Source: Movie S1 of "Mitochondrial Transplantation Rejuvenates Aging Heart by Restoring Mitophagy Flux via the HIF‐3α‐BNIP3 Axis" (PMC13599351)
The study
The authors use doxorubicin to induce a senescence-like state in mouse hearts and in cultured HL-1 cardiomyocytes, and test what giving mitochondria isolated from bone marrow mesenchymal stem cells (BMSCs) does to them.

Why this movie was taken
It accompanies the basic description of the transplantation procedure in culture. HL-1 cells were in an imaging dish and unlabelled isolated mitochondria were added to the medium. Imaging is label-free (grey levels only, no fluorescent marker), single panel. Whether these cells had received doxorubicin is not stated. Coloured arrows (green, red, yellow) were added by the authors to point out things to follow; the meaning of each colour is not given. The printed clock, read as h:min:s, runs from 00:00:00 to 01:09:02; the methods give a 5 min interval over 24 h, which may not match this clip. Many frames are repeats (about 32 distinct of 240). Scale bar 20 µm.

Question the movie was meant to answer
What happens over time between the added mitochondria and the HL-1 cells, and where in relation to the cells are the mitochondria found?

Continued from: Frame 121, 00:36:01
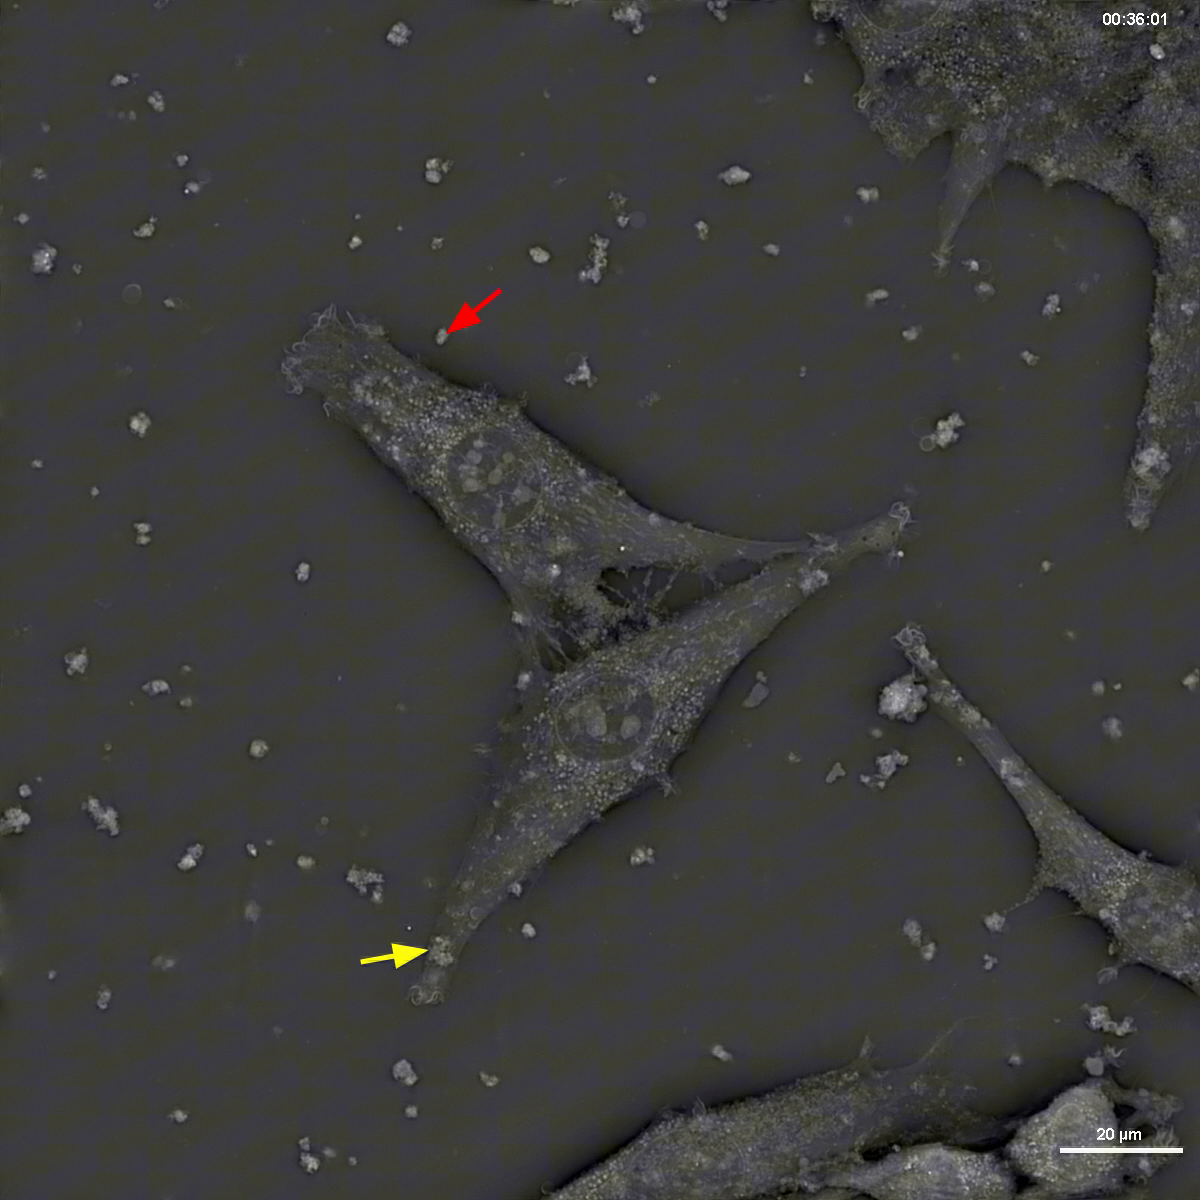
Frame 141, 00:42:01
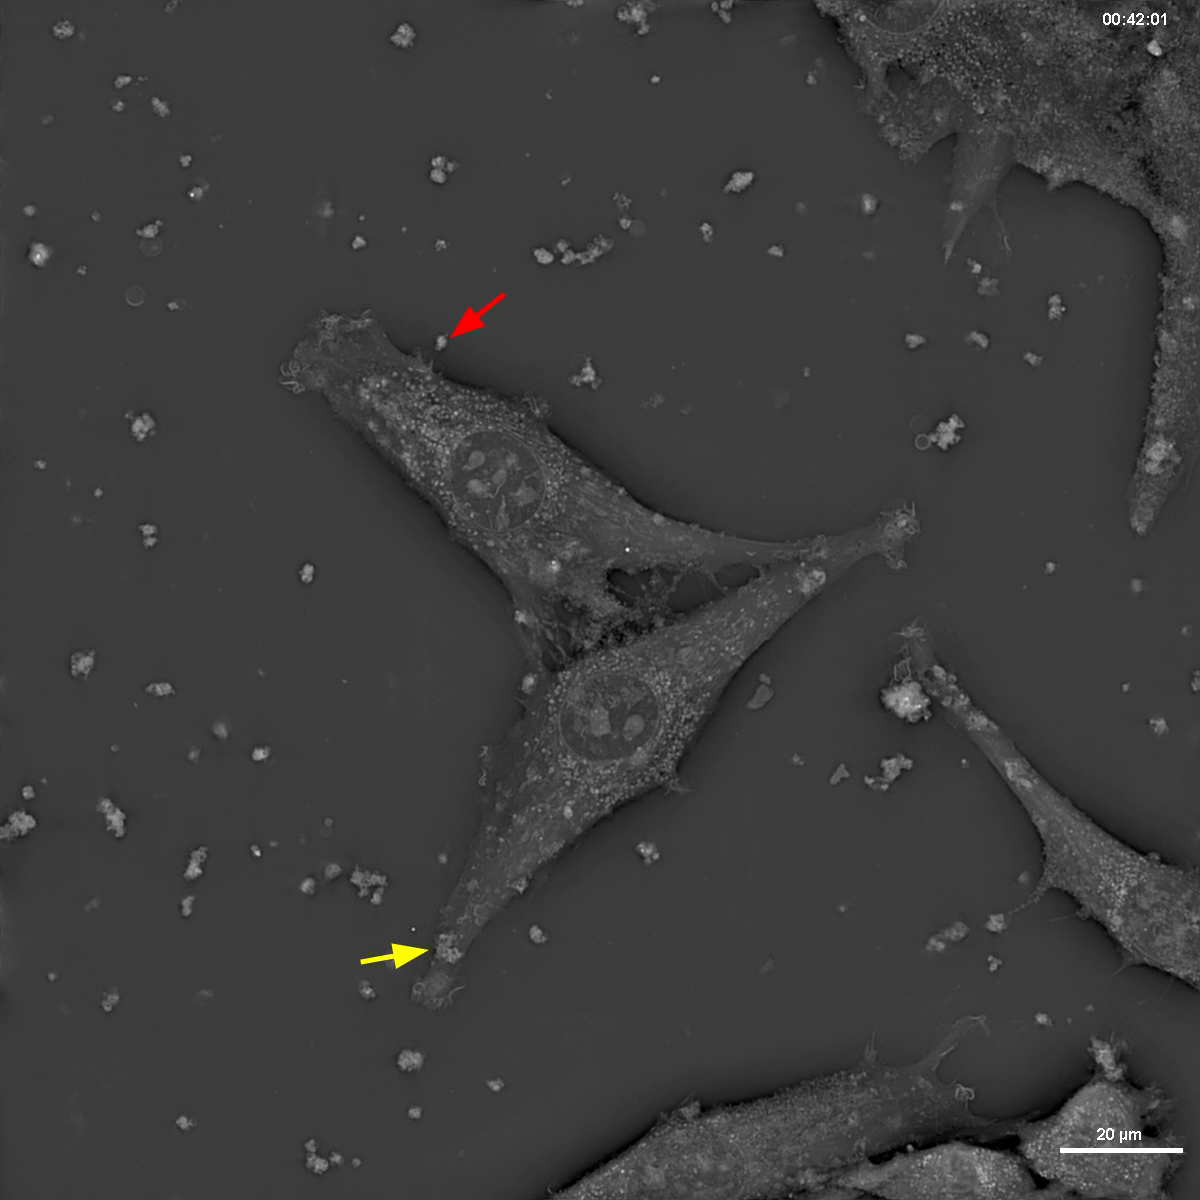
The HL-1 cells keep probing with ruffles, but only some contacts lead to inward transport. In the neighbouring cell's process, the newly caught pair moves about 3 µm farther from the tip and merges with granular material behind it. Looped folds extend at this tip, and round, low-contrast openings appear beside the pair by 39 min. These could be fluid-filled macropinosomes, though gaps between folds would look similar, and no particle is seen inside one. By 42 min thin strands from the same process reach a clump about 8 µm wide that is not drawn in, perhaps because it is too large or too well stuck to the dish.

Near the bottom, a clump shifts roughly 6 µm toward the presumed daughter cell and now meets its spiky edge, so capture probably also occurs in respreading cells.

The lower cell's cluster stays in its process while both its tips keep ruffling, which shows that ruffling alone does not carry the cluster further. The particle off the upper cell's flank, fixed until now, shifts just under 1 µm closer as short protrusions appear beside it, without clear contact.

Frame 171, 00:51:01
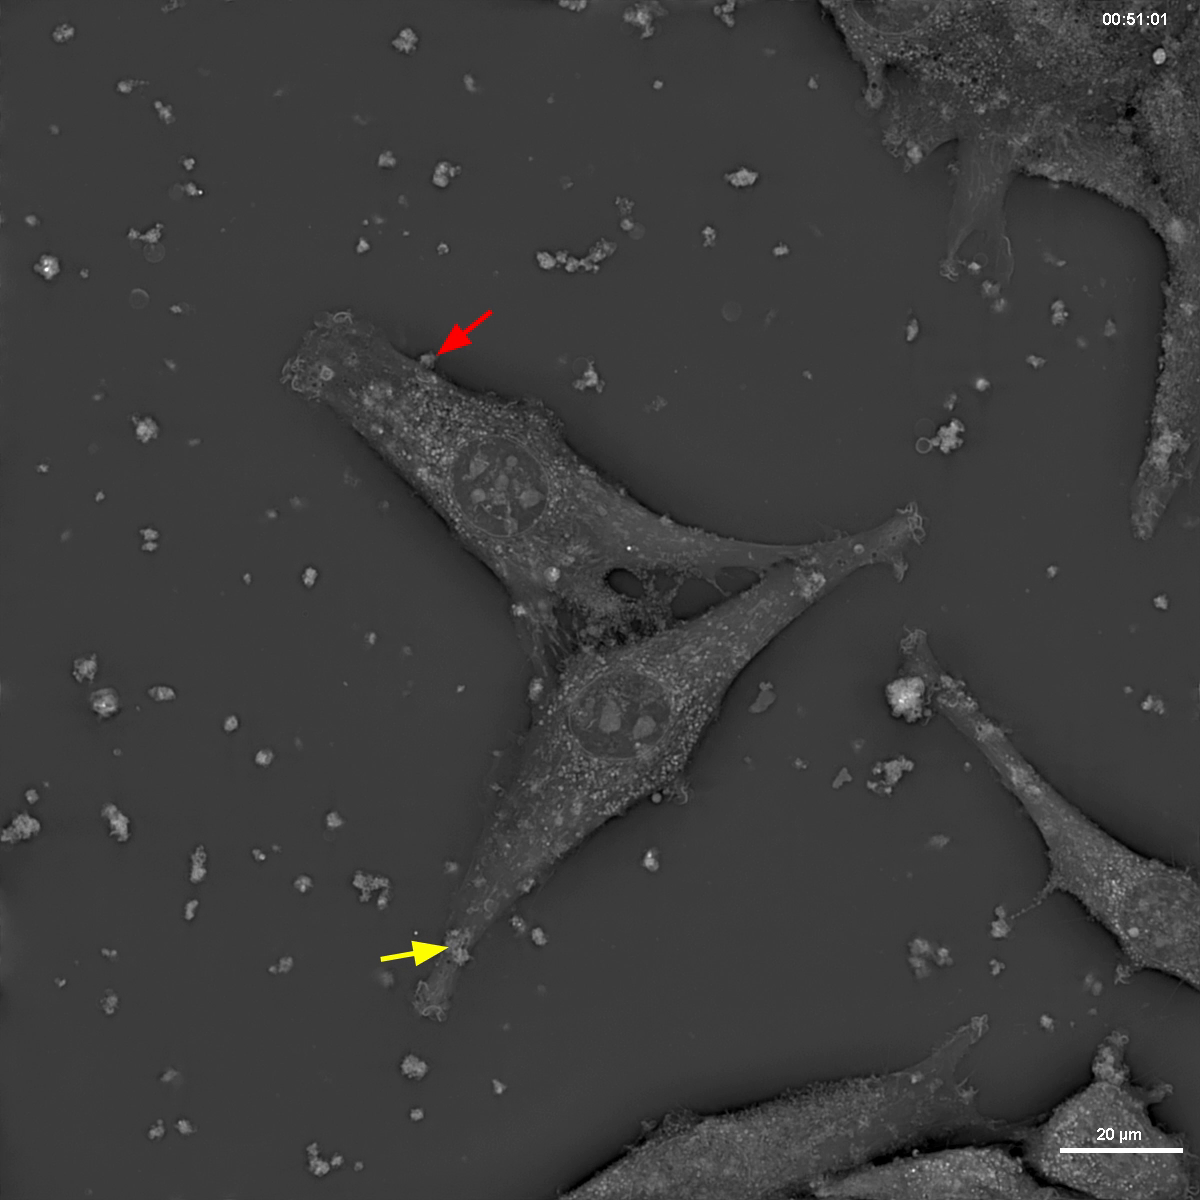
The upper HL-1 cell has now captured the particle off its flank that stayed put for about half an hour. Relative to settled neighbours, the particle moves roughly 3.5 µm toward the cell, gradually at first and with about half of the shift after 48 min, and it meets the margin by 51 min. Short protrusions at this edge preceded the approach, so they probably gripped the particle and pulled it in as they retracted. General flow is unlikely because neighbours stay in place, but chance detachment is possible. If it was stuck to the dish, as I suggested, the hold was reversible.

In the lower cell's far process, a bright body about 2 µm wide leaves the ruffles and travels roughly 8 µm inward, close to 1 µm/min, with small dark openings beside it at 45–48 min. It could be a captured particle or a dense vesicle formed at the ruffles. The arrowed cluster in the other process shifts only about 1.3 µm inward, mostly after 48 min, as its tip extends about 1 µm; bending and narrowing of the process contribute.

Small dark round spots persist behind the upper cell's ruffles, joined by a bright-rimmed ring; these could be macropinosomes or folds. Internalisation of the arrowed particles remains unproven.

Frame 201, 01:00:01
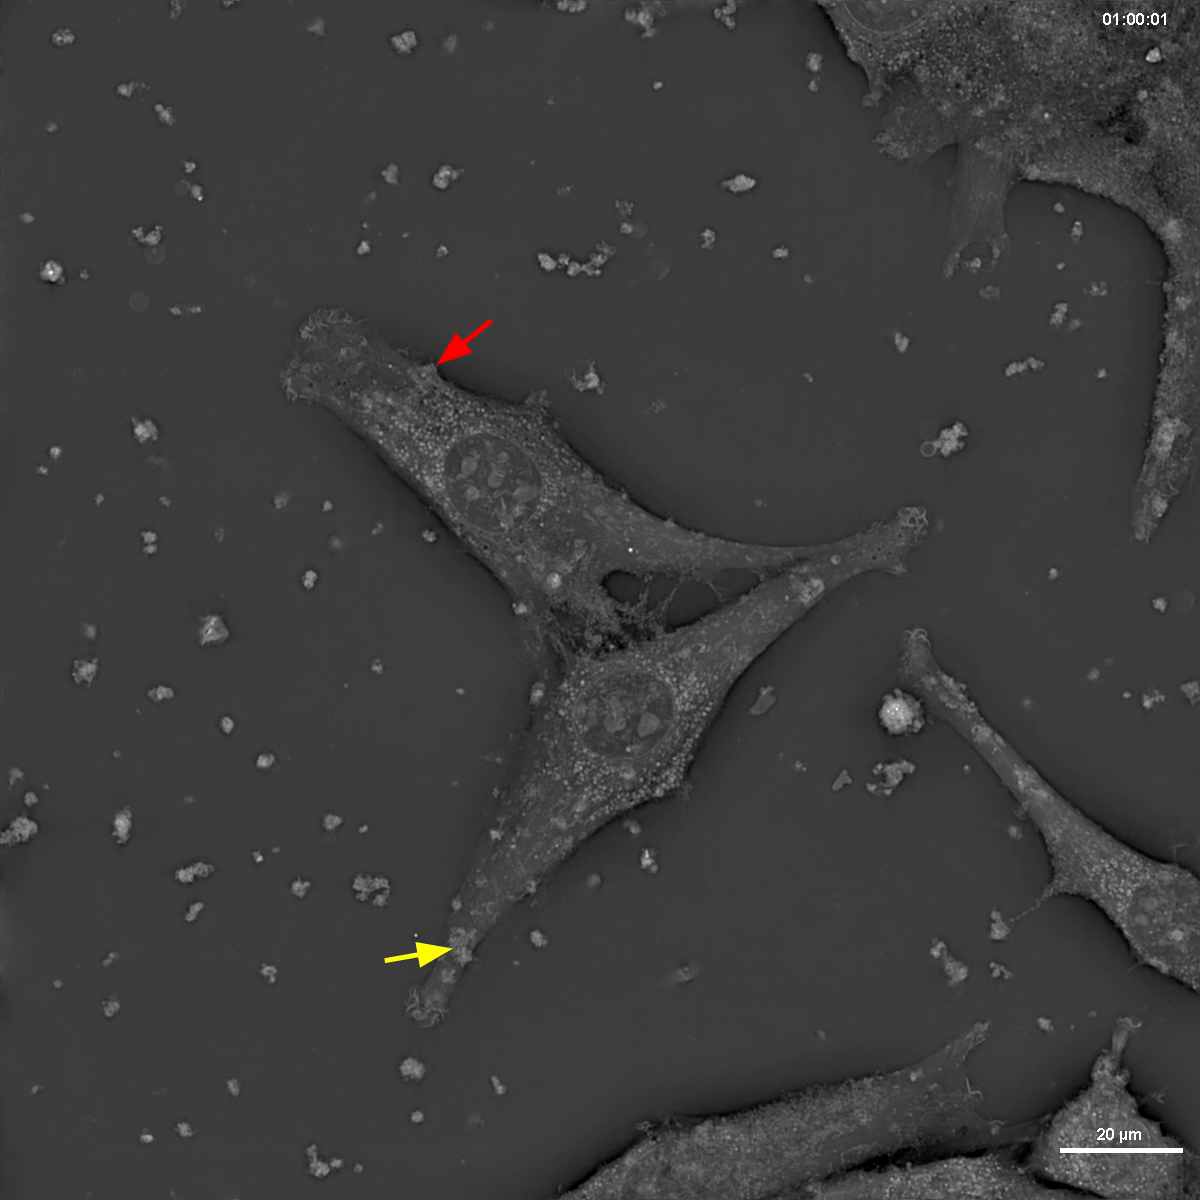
The upper HL-1 cell keeps its newly captured flank particle. The particle shifts between 1 and 2 µm inward relative to settled neighbours, while the nucleus moves about 1.5 µm toward the ruffling end. The particle is now a low bump continuous with the margin, which fits adhesion and perhaps early wrapping.

In the lower cell's far process, the round body travels another 4 µm toward the nucleus at about 0.45 µm/min, half its earlier speed, and approaches the clump caught there in the first minutes, which hardly moves. It could be a vesicle or a captured particle. Small dark spots gather behind those ruffles, probably fluid-filled macropinosomes, with no particle visible inside. In the process with the arrowed cluster, which nearly stalls, a second, smaller bright body appears at the ruffles by 54 min and lies nearly 4 µm farther inward by 60 min, between the tip and the cluster. It may be another catch, but its arrival from outside is not seen.

Contact can also fail: the neighbouring process loses its broad contact with the large clump, which moves about 2 µm away. The clump was therefore not firmly stuck to the dish, so size or weak adhesion better explains the failed capture.

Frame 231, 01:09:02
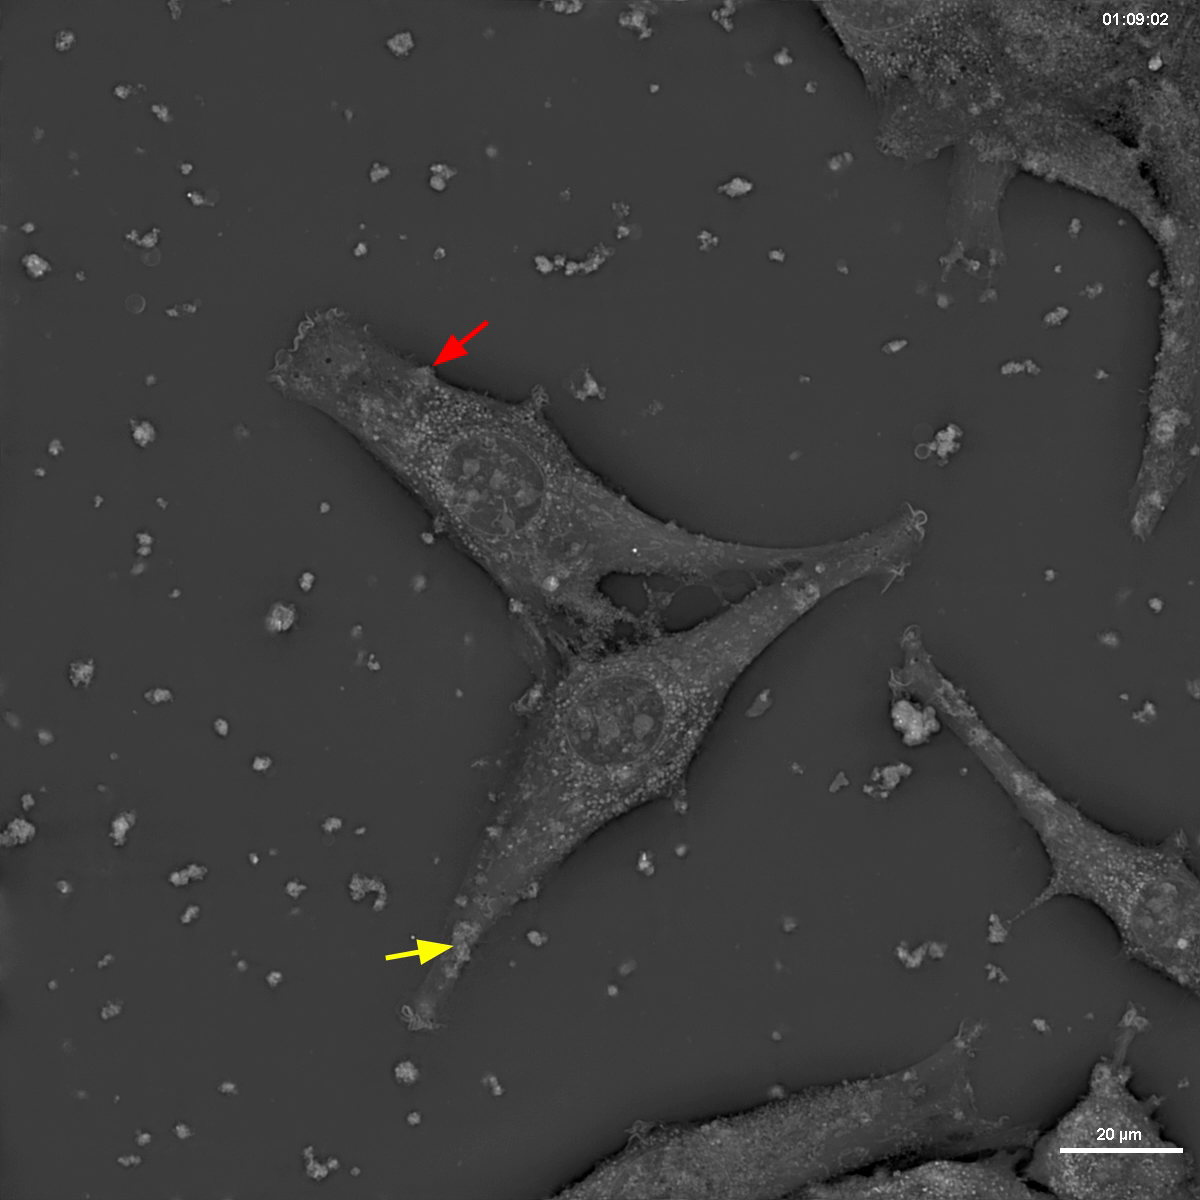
The HL-1 cells keep their captured particles while their ruffles continue to reshape. In the lower cell, the arrowed cluster moves about 1.6 µm farther inward, and the smaller bright body behind it follows until the two nearly touch. The tip advances by only about 0.5 µm, so this travel again does not depend on extension; retrograde actin flow or transport of engulfed cargo would both fit. Dark round openings behind both tips of this cell are largest at 63 min, about 1.5 µm wide, then shrink or vanish, as closing or maturing macropinosomes might; no particle is visible inside. In the far process, the round body slows to about 0.3 µm/min as it nears the clump caught there.

The neighbouring process regains contact with its large clump, which moves about 2.5 µm closer by 63 min and stays alongside as curled folds form. Lost contact was therefore not final.

The upper cell's flank particle stays at the margin. Over 69 min, the movie shows particles gathering at edges and within the outlines of processes. This supports capture and inward transport, but cannot establish internalisation or that every particle is a mitochondrion.

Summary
HL-1 cells gather added particles, probably clumped BMSC mitochondria, at their edges and move some of them inward. Ruffles at the process tips and short flank protrusions probably make the catches, and retrograde actin flow probably carries bound cargo toward the cell body. The upper cell's ruffling end meets its first particle by 3 min and shifts it inward through 21 min; by 27 min it blends with native granules. A second particle reaches that cell's flank by 15 min and can be followed only tentatively after 27 min. The lower cell's far tip catches an unarrowed clump by 3 min and carries it about 8 µm inward by 42 min. Its pointed tip captures a pair by 24 min, gathers it into one cluster by 27 min, and moves it along the process in bursts until 69 min. The neighbouring process pulls in two settled particles at 27–36 min, yet it touches a large clump, loses it and regains it without carrying it inward. A particle that sat still off the upper cell's flank begins to shift by 42 min, meets the margin by 51 min and stays. Many particles remain on the dish.

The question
The movie answers partly. Over 69 min, particles come into contact with the HL-1 cells, stay at their edges, and in some cases move inward within the cell outline. They are found on open substrate, at ruffling tips, along flanks, and over the processes behind the tips. Contact and inward movement are clearest at 0–15 min for the first particle, 3–42 min for the clump at the lower cell's far tip, 21–36 min for the lower cell's arrowed cluster, 27–42 min for the neighbouring cell's pair, and 42–60 min for the flank particle. The movie does not show whether particles are inside: a flat, label-free view cannot separate attached from engulfed, and no engulfment is resolved. Openings that look like macropinosomes form at ruffling tips, but none visibly holds a particle. The particles' mitochondrial identity, and any later fusion or function, also remain untested.

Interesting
1. In the lower cell, cargo moves inward while the tip extends outward: about 8 against 5 µm for the far-tip clump (3–42 min), and 2 against 1 µm for the arrowed cluster (24–27 min). This could be surface cargo riding retrograde actin flow before, or without, uptake; in fibroblasts, beads attached to the lamellipodium move rearward in a way that depends on actin turnover (PMC5299216). Confidence is moderate, since the processes also bend and the clump may gain material. Test: image labelled mitochondria with an actin reporter, inhibit actin or myosin II, and quench outside label to score uptake.

2. Two cells gain particles that had been still for about 25–30 min: the neighbouring process at 27–33 min, where a fold touches one of them, and the upper cell at 42–51 min, after short protrusions appear beside it. Cells may reach out and pull in settled organelles. Confidence is moderate, because chance detachment is possible at 3 min sampling. Test: faster membrane imaging, with inert beads of matched size as a control for mitochondrial specificity.

3. A rounded cell near the bottom shows separating chromosome bars at 3–6 min, splits by 15 min, and its daughters respread, one then meeting a clump. At least this cell was not growth-arrested, which bears on the unstated doxorubicin treatment. Confidence in division is high, but one cell cannot represent the dish. Test: compare capture in treated and untreated cells with cell-cycle and senescence markers.

